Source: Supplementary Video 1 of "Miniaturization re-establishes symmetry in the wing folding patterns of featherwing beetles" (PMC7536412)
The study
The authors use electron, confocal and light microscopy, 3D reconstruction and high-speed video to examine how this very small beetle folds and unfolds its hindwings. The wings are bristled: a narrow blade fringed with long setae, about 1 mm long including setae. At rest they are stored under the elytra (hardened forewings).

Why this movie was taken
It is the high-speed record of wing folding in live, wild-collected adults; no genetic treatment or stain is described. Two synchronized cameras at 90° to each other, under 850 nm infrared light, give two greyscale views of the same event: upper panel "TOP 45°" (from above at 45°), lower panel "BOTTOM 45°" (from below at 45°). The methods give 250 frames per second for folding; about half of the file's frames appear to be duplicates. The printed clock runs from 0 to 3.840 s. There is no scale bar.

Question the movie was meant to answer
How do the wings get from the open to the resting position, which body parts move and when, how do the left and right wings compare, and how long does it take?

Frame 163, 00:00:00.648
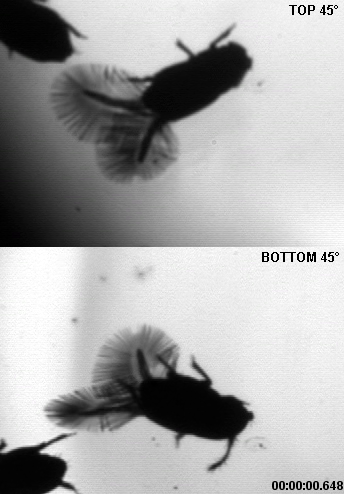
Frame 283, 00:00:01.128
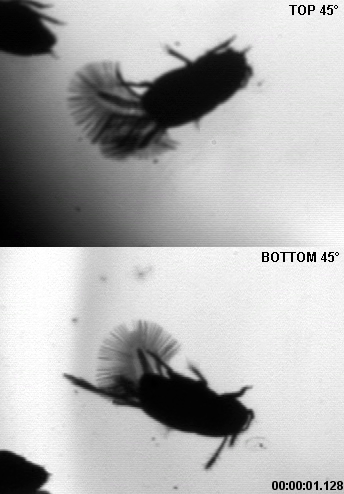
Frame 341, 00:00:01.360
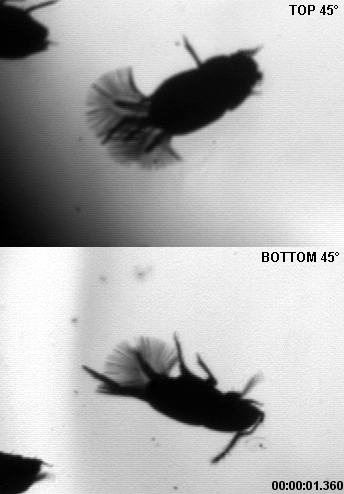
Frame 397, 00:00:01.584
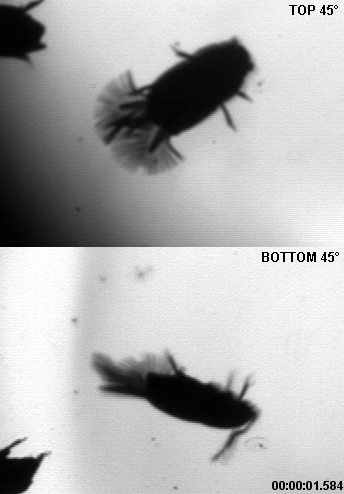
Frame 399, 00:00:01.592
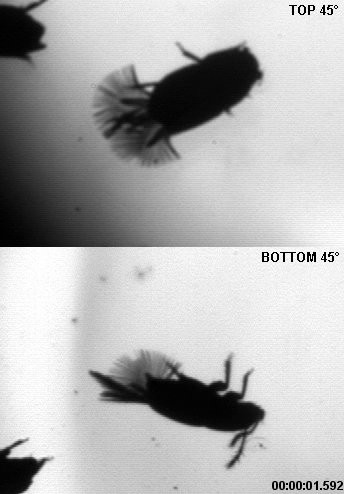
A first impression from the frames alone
Both wings are taken in together, with no clear wing-by-wing order. Only the initial hinge swing is sequential. From 0.216 s on, both fans protrude together and both shorten. From above at about 2.74-3.11 s, two remnants of roughly similar length still flank the rear end. In some other beetles, rove beetles for example, left and right wings fold by different patterns (established knowledge). Near-simultaneous uptake fits a mirror-like fold driven by one median actuator, but silhouettes hide the creases and which wing lies on top.

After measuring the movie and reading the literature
Both beetle wings are tucked in together
In the one filmed bout, the tiny beetle's two feathery wings swing back one after the other but are then drawn under the wing covers at about the same pace, which fits the mirror-symmetrical fold the authors already describe.

Three things the claim needs are missing. There is only one folding bout (1 of 1), so repetition cannot be tested. The abdomen's grip on the wings is hidden under the elytra. And stroke-by-stroke synchrony came out negative: a rate correlation of 0.42 between the wings fell to -0.10 once the shared head reference was smoothed.

What can be seen is that both wings draw in at a similar overall pace. The two camera panels are at right angles and share the horizontal axis, so they give 3D positions. I tracked both blade tips and measured their distance to the head. From 0.216 to 1.536 s the left drew in by 27.0 px and the right by 28.3 px, differing by -1.2 ± 1.7 px. A second reference, the body centroid, gives the same result, and the best lag is within 24 ms either way. Delays of 120-280 ms added to the data are recovered, and the plainly sequential opening swing shows as a 29-42 px difference that disappears by about 0.17 s. The left wing looks longer from above only through projection.

Some results limit this. Systematic digitising error of about 5 px could hide a constant lead close to one stroke; only the shape of the two curves argues against it. The right wing reaches some levels up to 144 ms later. After about 1.9 s only the fringes show. My first readings had the left longer in 6 of 6 frames; other defensible points closed the gap in 4 of 4. Late order is therefore unresolved below about 10 px.

The interpretation needs two corrections. Simultaneous uptake does not reveal a mirror fold, because the source says rove beetles fold overlapped wings simultaneously and asymmetrically. The symmetry evidence is the micrograph of the folded wings. And the actuator is one abdomen, moving up and down, but with patches to each side of the midline. One abdomen drawing in both wings is the best explanation for this bout; it is inferred.

The paper's title, text and figures already report symmetrical folding by abdominal strokes. All four figures and the supplement were opened, and none gives left-right timing. What remains is a small measurement from one bout that agrees with the authors' own result. My searches found no other open paper on left-right folding timing in this family, but they cover only part of the literature.

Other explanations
1. One wing leads by about a stroke (0.26-0.37 s, inferred from the paper's 7-10 strokes in 2.62 s) (about 0.12). For: frame-locked error allows about ±300 ms in the fixed-offset lag. Against: best lags are only ±24 ms, and -40 to +8 ms with offset free; mean difference -1.2 px.
2. The wings alternate between strokes within an equal overall pace (about 0.15). For: no rate correlation with a smoothed head (-0.10). Against: the difference never exceeds 5.8 px, and tracking noise of 2-3 px would also remove the correlation.
3. Wing-by-wing order late, in folds 3-4 after 1.9 s (about 0.15). For: left fringe longer in 6 of 6 first readings. Against: with other defensible right fringe points the gap closes to between -1 and +2 px in 4 of 4 frames re-read.
4. Simultaneous but asymmetrical folding, as in rove beetles (about 0.03). Against: SEM of folded wings is mirror-like (Fig. 1D); blade tips stay 56-102 px apart in sampled frames.
5. Artefact of duplicated frames: rejected, 0 of 480 kept pairs identical.

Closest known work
PMC7536412 (the source, the only paper opened). Same: symmetrical fold, both wings folded by the same abdominal movements. Left as new: only a left-right time course of one bout. Its ref. 28 on rove beetles (overlapped wings, simultaneous but asymmetrical) was not found in the open set, so I rely on the source's description. PMC5852455 (ladybird wing locking) and PMC8810381, PMC7547253 (featherwing flight): abstracts only, not opened; no folding timing in the abstracts.

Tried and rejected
Blade length in one view: misleading; the left looks longer in TOP (168 against 146 px at 0.216 s) by projection. Rate correlation as proof of shared strokes: rejected; 0.42 exceeds every circular shift (maximum 0.29) but drops to -0.10 with a smoothed head path, so it comes from head motion or error. First fringe readings (left longer in 6 of 6): not kept, because the result depends on which right fringe point is chosen. Individual abdominal strokes were not resolved.

